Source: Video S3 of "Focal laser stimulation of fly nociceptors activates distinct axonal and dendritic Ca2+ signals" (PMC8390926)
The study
The authors use a focused 405-nm laser to make very small, local lesions in living, unanaesthetised Drosophila larvae (68–72 h after egg laying), held still in a PDMS device, and record calcium signals in class IV dendritic arborization neurons, which are nociceptors under the cuticle.

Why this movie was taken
It is the non-contact case, in which the laser (80% power, pulse of 0.1–0.2 s) is aimed next to the neuron's dendrites but not on them. A companion movie shows the laser aimed on a dendrite. Class IV neurons express the calcium sensor GCaMP6f (green, brighter when calcium rises), imaged on a spinning disk confocal at 8–10 frames per second. Single panel. The printed clock runs from -12 to 25 s; zero is presumably the laser pulse. The white dot is not explained, but probably marks the laser target. The broad green band at left is not identified. Scale bar 50 µm.

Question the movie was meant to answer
Does calcium change in the neuron when the laser is aimed beside its dendrites, and if so, in which parts and when?

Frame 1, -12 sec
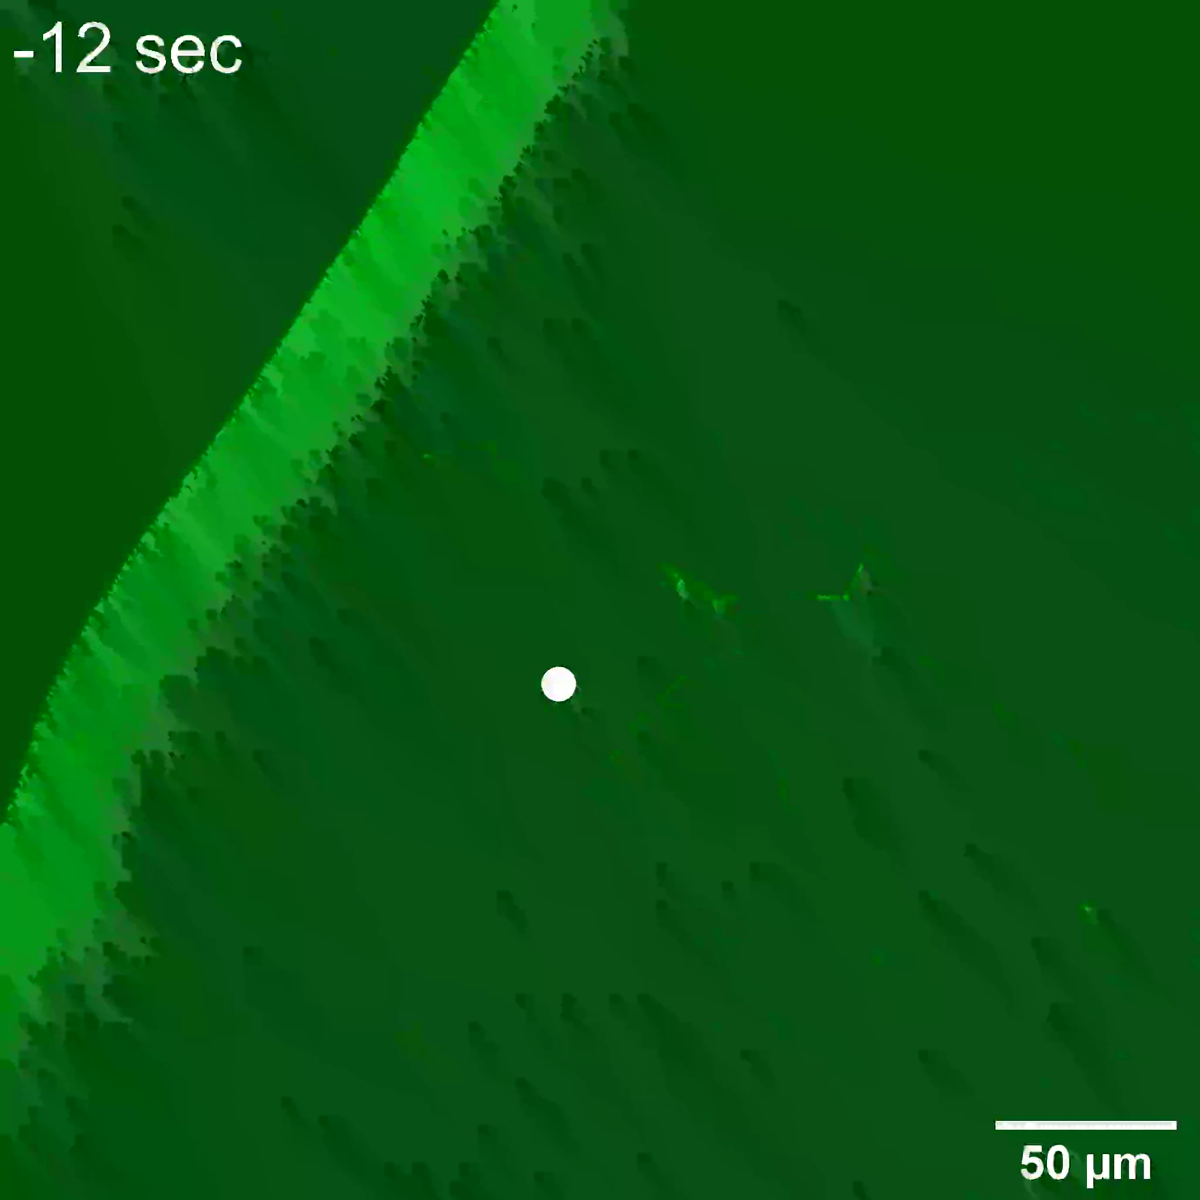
The system is a class IV nociceptor in a living larva, before the laser fires. These neurons spread a flat, highly branched dendritic arbor along the inner (basal) surface of the epidermis, beneath the cuticle (PMC11075839), and each sends an axon to the ventral nerve cord, where its firing can drive escape rolling. In other work, harsh touch, heat and short-wavelength light open cation channels in the dendrites; strong depolarisation then recruits voltage-gated calcium channels, and GCaMP6f reports the calcium that enters.

Here the pulse will land beside the branches, probably at the white dot. The experiment therefore asks whether the neuron detects damage it does not directly suffer, through scattered light, heat, tissue deformation or substances from injured epidermal cells, and whether any signal stays local, fills the arbor or appears in the axon.

Now only a few short fragments of the neuron stand out, the clearest roughly 45 µm from the dot. This first image is so coarsely compressed that even the bright band is smeared, so the missing branches say nothing about calcium, and I cannot yet tell soma from dendrite. The bright band is probably autofluorescent cuticle at the body edge or a fold, so I would not read it as neuronal calcium.

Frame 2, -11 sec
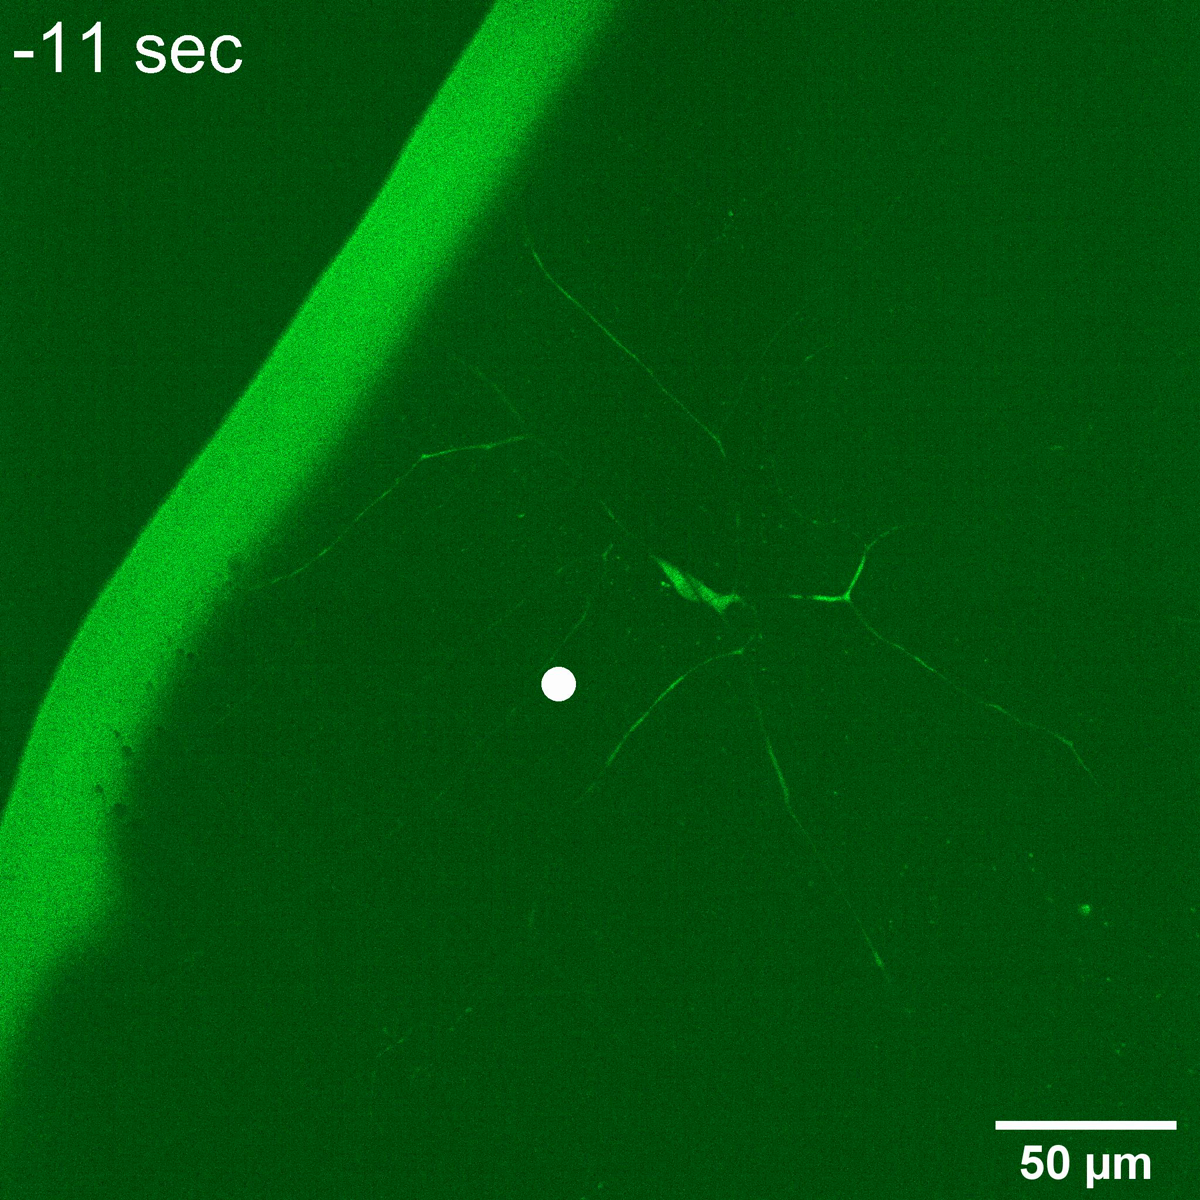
The neuron is still unstimulated, and its layout can now be read: a spindle-shaped soma gives off several primary dendrites that radiate and fork across the body wall, one reaching the inner margin of the bright band. The sudden appearance of the arbor is not a calcium rise, because the first frame was badly degraded by compression.

One process differs from the rest: it leaves near the soma's base and runs straight and unbranched away from the bright band to about 115 µm from the soma. It is probably the axon. In the companion on-dendrite recording of what appears to be the same cell, this process brightens before the dendrites do.

GCaMP6f is modestly bright in the soma and thicker branches, probably because they hold more sensor-filled cytoplasm, and faint in the probable axon, so this clear frame is the best resting baseline. The gaps in the dendrites probably mark where they leave the thin focal plane. A well-resolved dendrite passes roughly 25 µm from the dot, but a much fainter one runs only about 6 µm away, so "beside the dendrites" still means very close to fine branches.

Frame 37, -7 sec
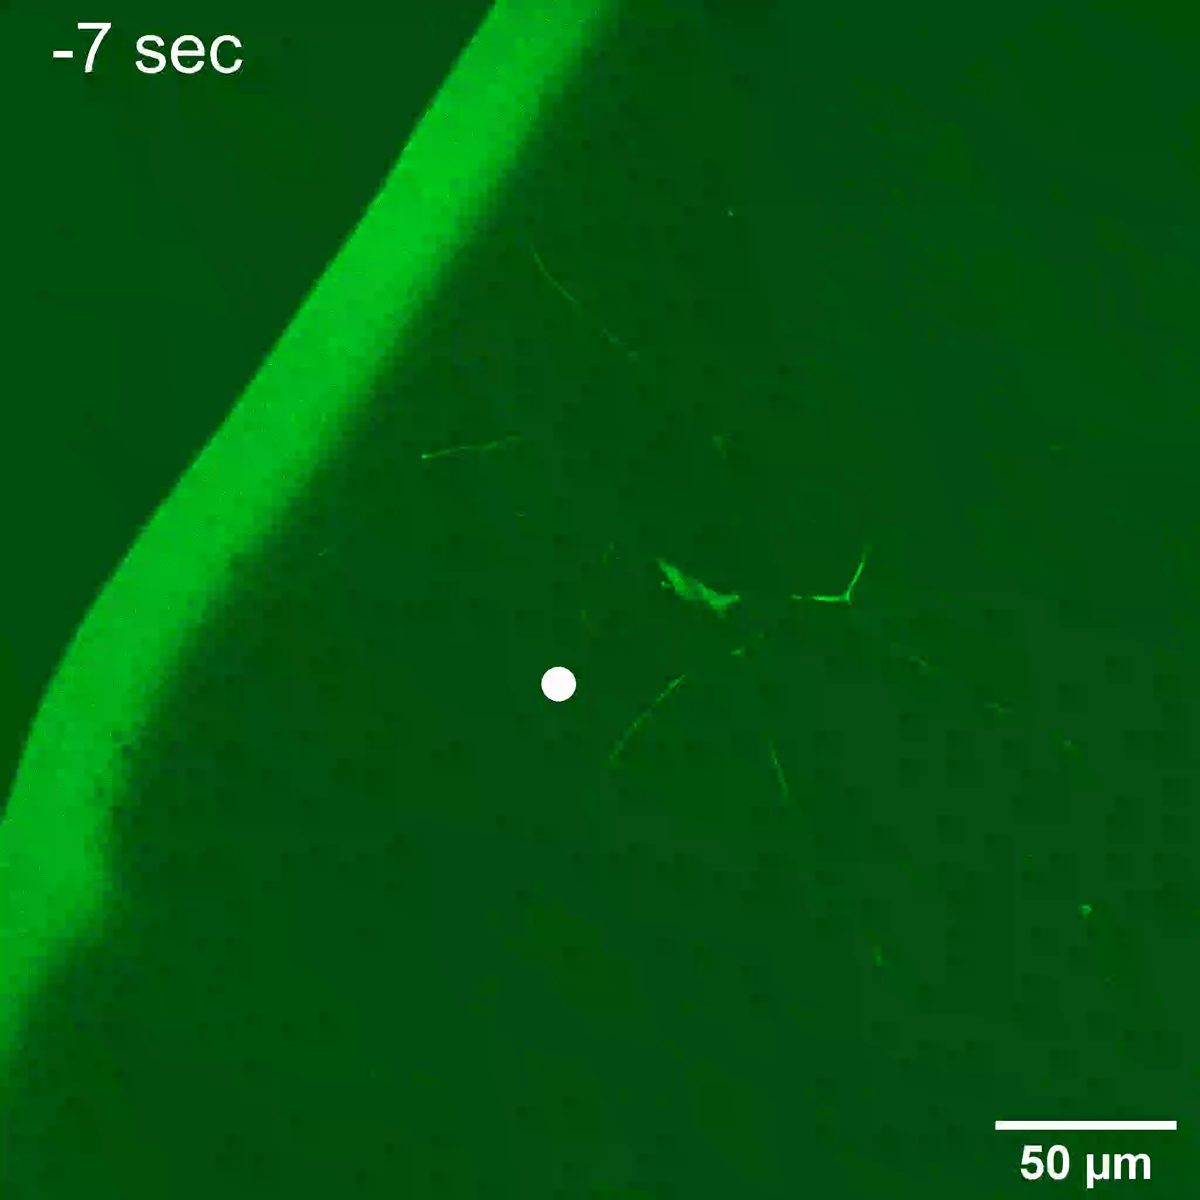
The neuron stays at rest over these four seconds: the soma and the nearest thick, forked dendrite hold their position and show no clear rise in GCaMP6f signal, and no calcium wave crosses the arbor. The apparent loss of the finer dendrites is not retraction or falling calcium, because image grain disappears across the whole field with them, as expected from compression.

The steady signal does not mean the neuron is electrically silent. In other work, class IV neurons fire sparsely without stimulation, and isolated spikes probably admit too little calcium to show here. Blue light can also excite these cells, so the stable baseline suggests that the imaging illumination is not driving a strong response. The body wall also holds still, so muscle contraction is not visibly stretching the dendrites. A clear rise after the pulse would therefore be easier to attribute to the laser, though weak changes in fine branches could be missed.

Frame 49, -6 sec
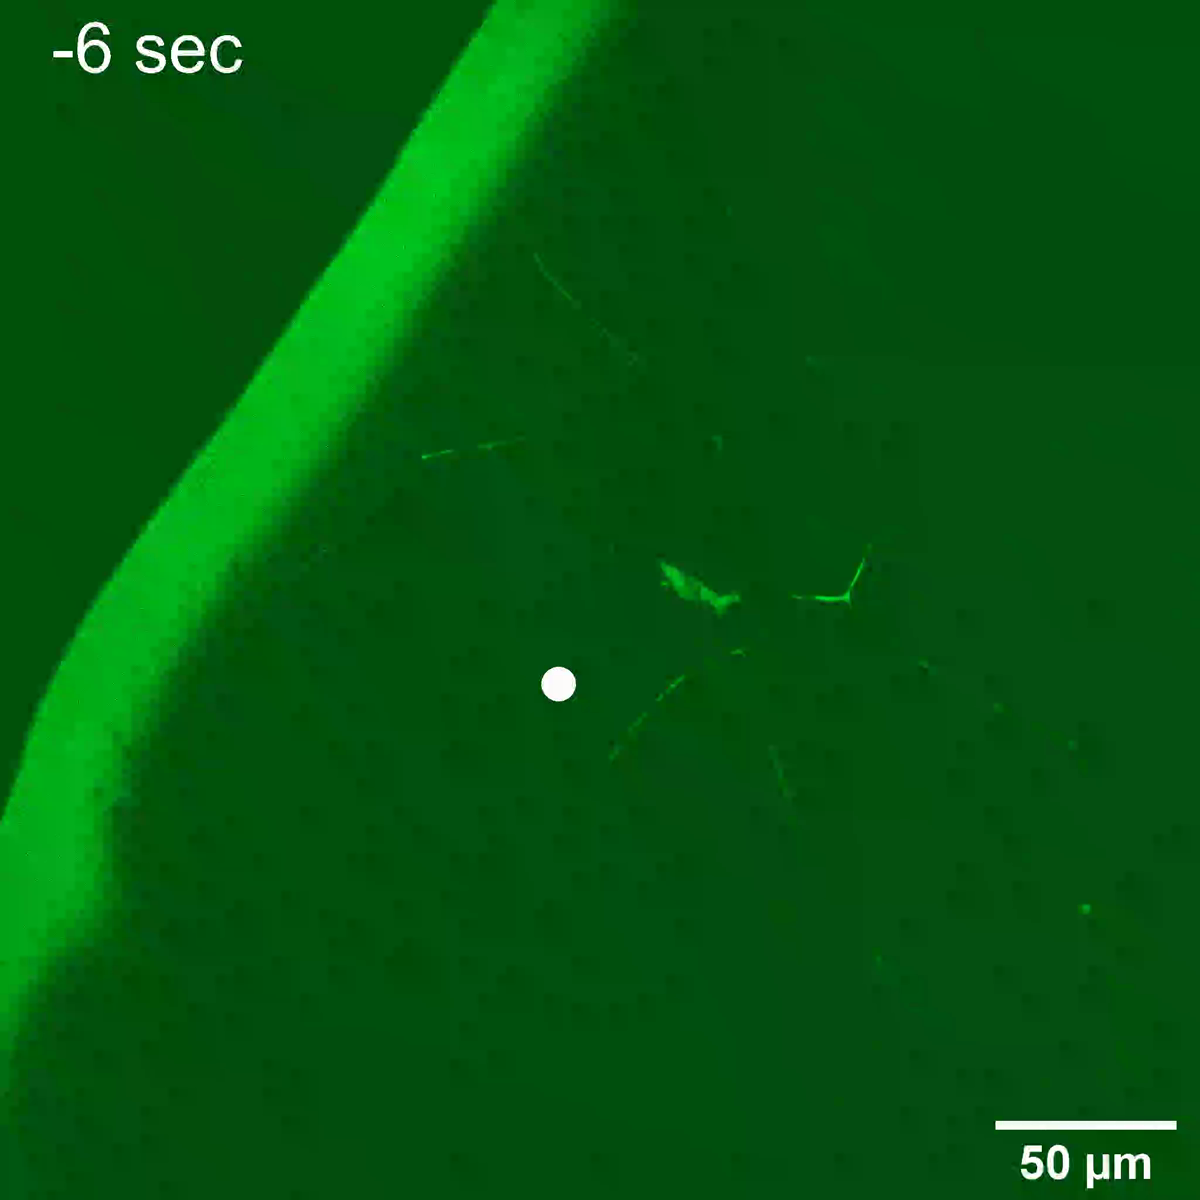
The neuron remains at rest, about six seconds before the presumed laser pulse. GCaMP6f stays about as bright in the soma and in the thick forked dendrite beside it as a second earlier, and no calcium rise starts in, or travels along, any branch that can be followed. The body wall also keeps its position, so the larva is not visibly contracting or pulling on the arbor.

The dendrite nearest the dot and the one closest to the bright band now look more broken. This is probably compression rather than beading or degeneration, because faint detail elsewhere is redrawn at the same moment and nothing has yet injured the cell. The soma and thick branches therefore remain the most reliable places to look for a response, whereas a brief, local calcium signal in the fine dendrites near the dot could go unseen.

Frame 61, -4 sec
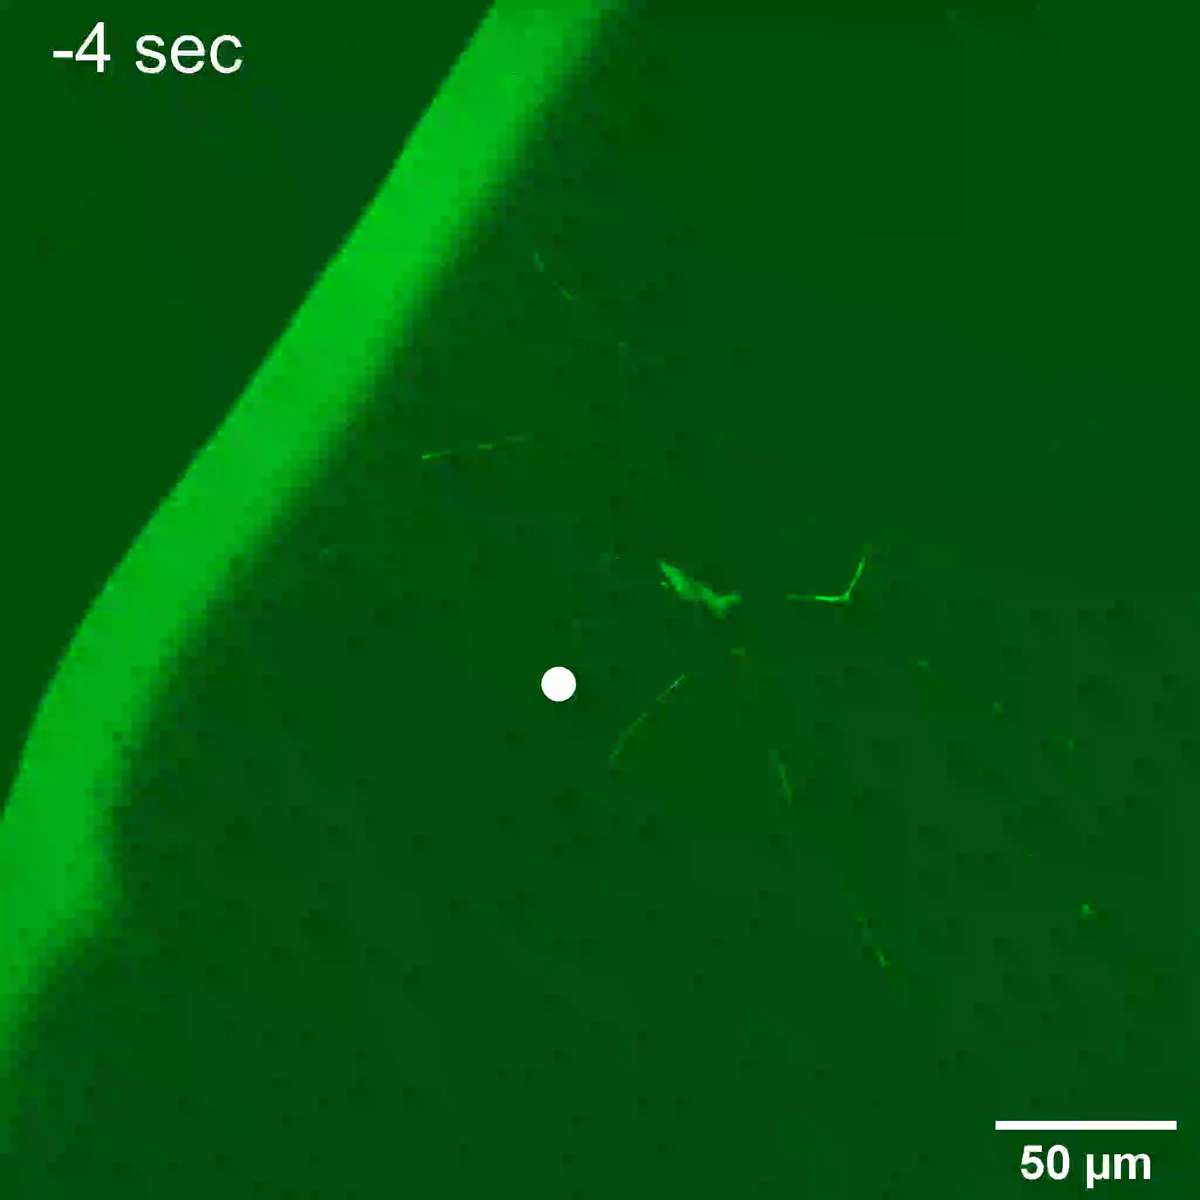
The neuron is still at rest about four seconds before the presumed pulse: the soma and the thick forked dendrite beside it keep about the same GCaMP6f signal, and no rise spreads along a branch. The dendrite pointing toward the bright band looks more continuous again, which supports the earlier reading that its breaks were not beading, since dendrites that bead through injury would be unlikely to smooth out this quickly.

The far stretch of the probable axon, roughly 110 µm from the soma on the side away from the bright band, becomes easier to see. It is no brighter than in the first clear frames, so it stays within its resting range. A few spontaneous spikes could add a little calcium there, but compression is the simpler cause, because other fine branches fade and the background texture changes at the same moment. The arbor also holds its position, so body-wall movement is probably not stimulating it.

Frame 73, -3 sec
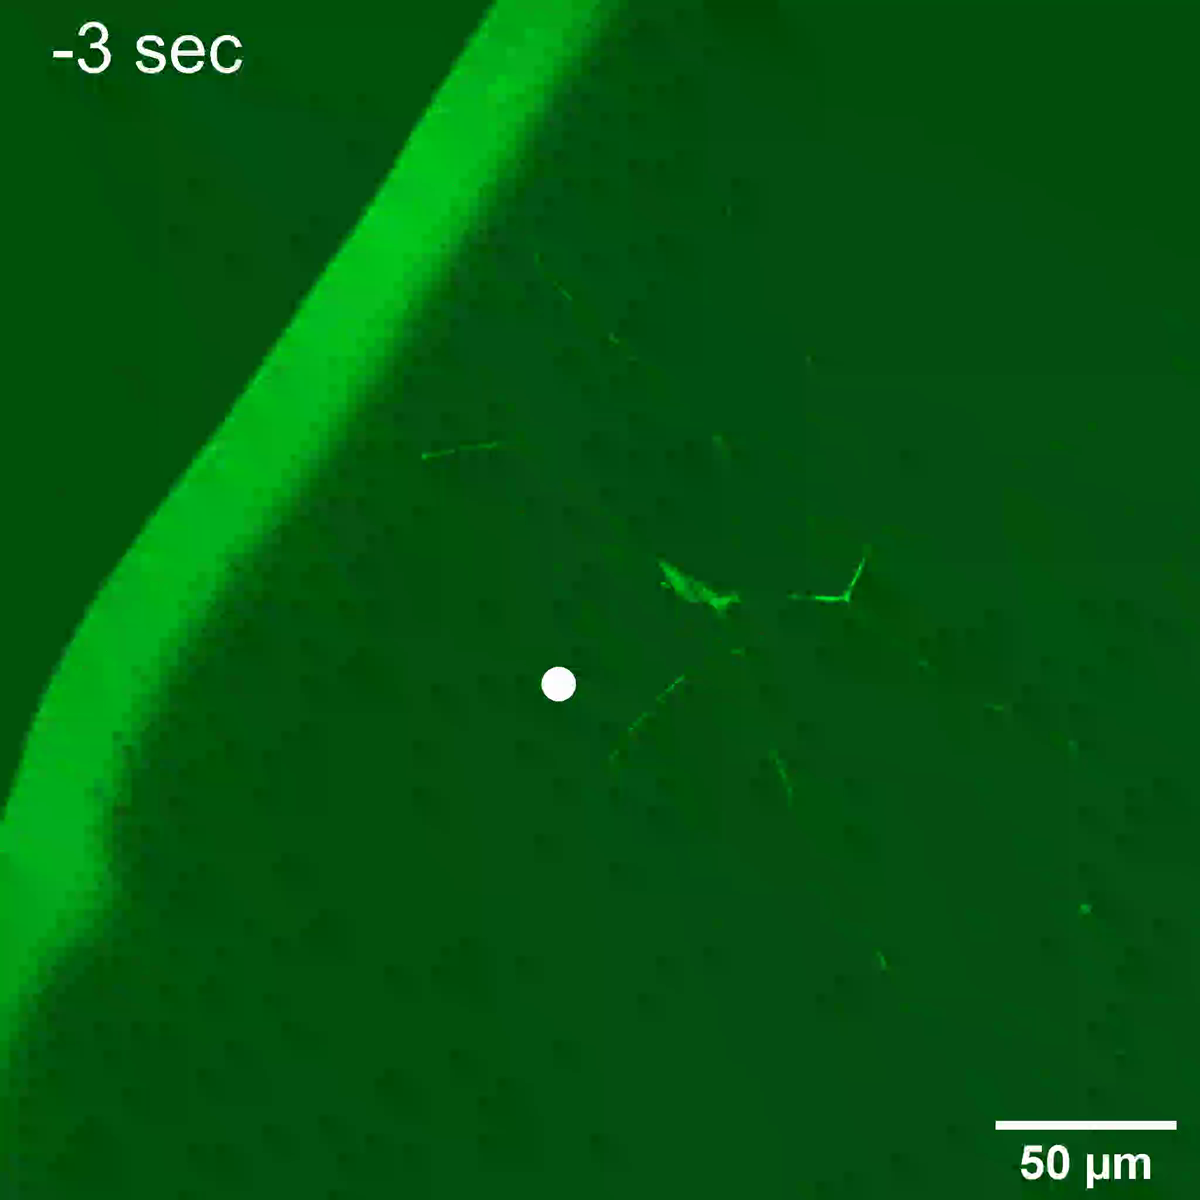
The nociceptor is still at rest about three seconds before the presumed pulse. GCaMP6f stays about as bright in the soma and the thick forked dendrite beside it, and no calcium rise travels along the arbor. Both also hold their positions, so the larva's body wall is not visibly pulling on the neuron.

The far stretch of the probable axon that stood out a second ago has shrunk to a short fragment, while faint pieces of other branches appear between the soma and the bright band. A brief axonal transient could fade this fast, since GCaMP6f signals decay within about a second in other neurons. However, the stretch never rose above its earlier resting level, and unconnected branches gain and lose detail together with the background, which favours compression.

The dendrite nearest the dot looks patchier but follows the same course, so I see no sign of retraction or injury. The soma and thick dendrite therefore still give a steady baseline.

